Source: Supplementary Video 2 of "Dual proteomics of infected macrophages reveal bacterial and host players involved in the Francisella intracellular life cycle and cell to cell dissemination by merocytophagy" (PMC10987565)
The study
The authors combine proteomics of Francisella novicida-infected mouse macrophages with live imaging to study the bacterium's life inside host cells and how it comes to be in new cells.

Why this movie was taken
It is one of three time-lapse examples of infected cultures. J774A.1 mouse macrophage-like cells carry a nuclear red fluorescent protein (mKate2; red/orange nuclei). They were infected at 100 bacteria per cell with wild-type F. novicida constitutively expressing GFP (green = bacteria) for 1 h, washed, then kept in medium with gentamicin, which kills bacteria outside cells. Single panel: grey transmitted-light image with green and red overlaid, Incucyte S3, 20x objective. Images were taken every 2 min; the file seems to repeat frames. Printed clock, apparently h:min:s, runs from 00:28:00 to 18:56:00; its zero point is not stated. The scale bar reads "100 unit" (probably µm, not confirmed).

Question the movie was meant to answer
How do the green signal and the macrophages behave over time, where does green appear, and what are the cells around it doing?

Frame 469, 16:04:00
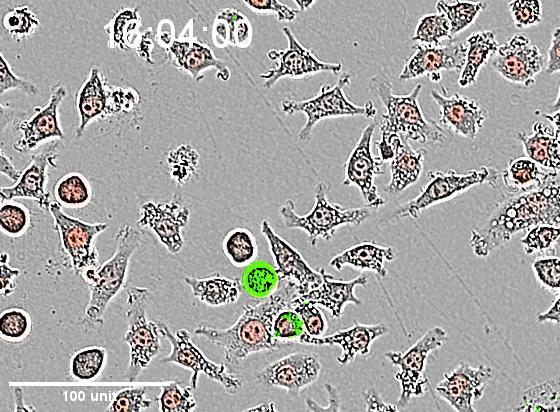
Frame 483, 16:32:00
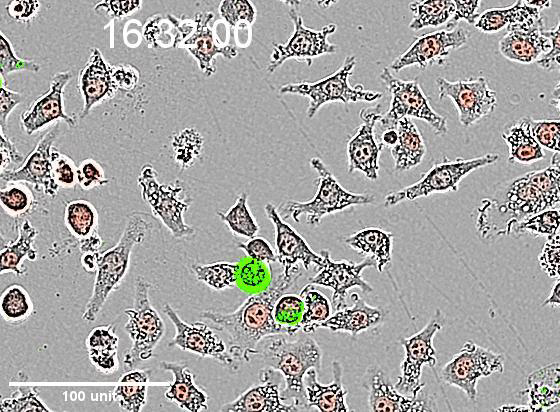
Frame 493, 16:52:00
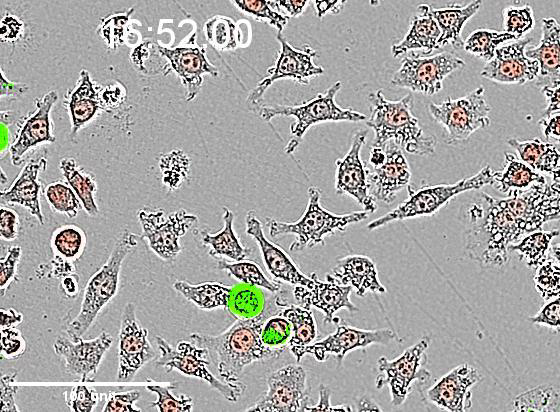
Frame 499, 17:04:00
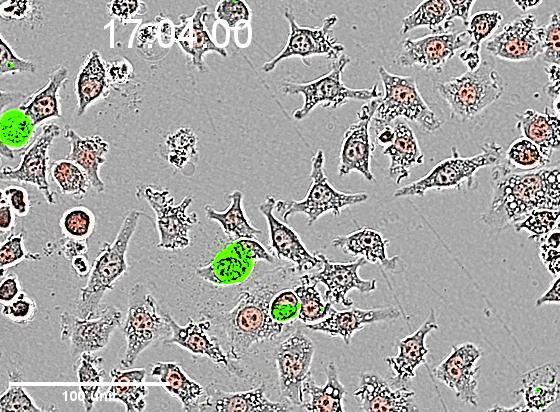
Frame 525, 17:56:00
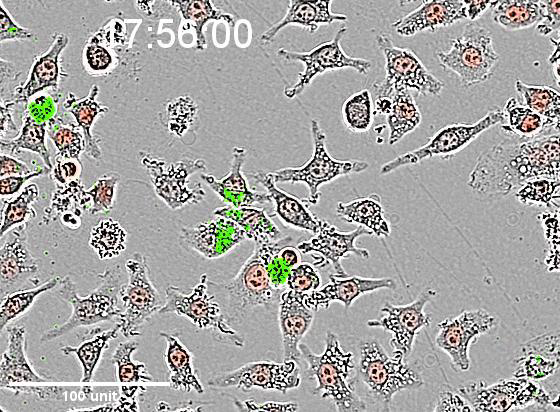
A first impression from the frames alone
A collapsing host is divided among three attached macrophages within about an hour. Seen: the ball bulges at 16:58-17:04, becomes lobed, and by 17:38 no separate host remains. GFP patches lie in or on three attached spread cells. There is no wide cloud like the one in the study's pyroptosis example. Inference: attached phagocytes tear apart and share a failing host, so one infected cell becomes several GFP-positive cells without any bacterial growth. This differs from whole-corpse efferocytosis by one cell and from infection by freely dispersed bacteria.

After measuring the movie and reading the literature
Three macrophages divide up one collapsing infected cell
In one filmed case, a bacteria-packed macrophage collapsed and its glowing contents ended up as three separate patches, in or on the three macrophages already touching it, within about 40 minutes.

What cannot be tested comes first: the movie has one plane, no membrane label and no viability or membrane-integrity dye, so rupture, active tearing and internalisation remain inferences.

What is seen is clear for 1 of 1 central host. After registration for stage jitter, the round GFP-filled cell bulges at frames 496-497, forms lobes that each reach an attached neighbour, and by 514-516 is three patches in or on 3 of 3 attached cells, with no host body left. Two of the three are sisters born beside the host.

A shared remnant is not peculiar to this host. By eye, 3 of 4 collapses examined place GFP in or on two or more neighbours: the central host, the left host and Video 1's burst cell. The lower host is incomplete, and a clean three-way split was seen only once. Video 3 repeats Video 1's field and clock and is not counted.

The first reader's contrast with pyroptosis needs narrowing. There is no wide GFP plume, but dark specks near the host rise from 4.99 to 8.70 per 1000 px at collapse while a distant region stays flat. This is modest: windows were chosen after looking, frames are not independent, and the green-dot detector failed on both events. It favours leakage or rupture with most material retained, then shared uptake (0.65). Whether neighbours' pulling caused the collapse is unresolved, because bulge and specks start within one or two frames.

After division, GFP display area falls in 3 of 3 recipients, from 1,142 px in total at 514-518 to 397 px at 546-556. Killing, acid quenching, digestion or dispersal below threshold could all do this. My brightness control, the lower host, rises from 387 to 633 px, but it is itself breaking up, so dimming is not rigorously excluded. Area also changed before collapse, so its near-constancy during division is weak evidence of conserved content. Productive infection of these recipients is not shown.

The paper's legend says clustered cells 'subsequently get infected', and its Discussion holds that donors stay alive, unlike phagocytosis. In this one event the donor does not survive. Fig 4B shows an earlier stage, and earlier transfer to the lower cell may still be live transfer. Fig 5 does not separate the two routes.

The nearest opened precedent is fly-embryo efferocytosis, where several macrophages often clear one fragmenting corpse (PMC7612538); live-donor Francisella transfer is also known (PMC4786427). What is left is a Francisella-laden example in the paper's own showcase movie: a new case of a known kind.

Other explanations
(1) Remnant lies on top of the cells, not taken up: 0.15. For: no z-stack. Against: patches follow 3 of 3 cells and fragment. (2) Live-donor merocytophagy as the paper defines it: 0.08 for this event. For: long contact, earlier partial GFP transfer near 13:06-13:36. Against: 0 of 1 donor body survives. (3) Attached cells tear an intact host and kill it (the first reader's stronger claim): 0.10. For: bulge starts at contacts at 496-497. Against or unresolved: specks begin within one or two frames, so order cannot be decided at 2 min per frame. (4) Uptake of freely scattered bacteria: 0.02; GFP moves as contiguous masses, gentamicin present. (5) Jitter or display artefact making the partition: under 0.02; it persists after registration over many frames. Threshold or dimming could make part of the later fading.

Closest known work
Nearest opened: PMC7612538, fly embryo: 'multiple macrophages were often required to clear a single, fragmenting apoptotic corpse'. Same: one corpse shared by several phagocytes. Differs: apoptotic, uninfected, in vivo. What is left as new: the same kind of sharing for a Francisella-laden macrophage remnant, one clear event. PMC4786427 (opened): Francisella transfer between J774 cells; donor survives. PMC12043706 (opened): merocytophagy via Syk; no dying-donor sharing in passages found. PMC5319838 (opened): macrophages ingest dead Mtb-infected cells and then often die; no division among several found. PMC11695261 (opened): filopodia on pyroptotic corpses engage dendritic cells; cites Jorgensen 2016 (PMC5030797, could not be opened), whose title says pyroptosis captures bacteria and leads to efferocytosis. Abstract only: PMC6499538, PMC10611922.

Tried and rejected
Green-dot counting in cell-free area: near zero even during Video 1's visible plume, so uninformative. Roughness and dim-green measures: confounded by moving cells. Repeated-frame test: none found, weak because of jitter. Video 3 as a repeat: same event as Video 1. Lower host as brightness control, used in my first version: withdrawn as proof because that host is itself collapsing; the fading is reported as display area only. Constant area as proof of conserved GFP: withdrawn, since area changed before the collapse.

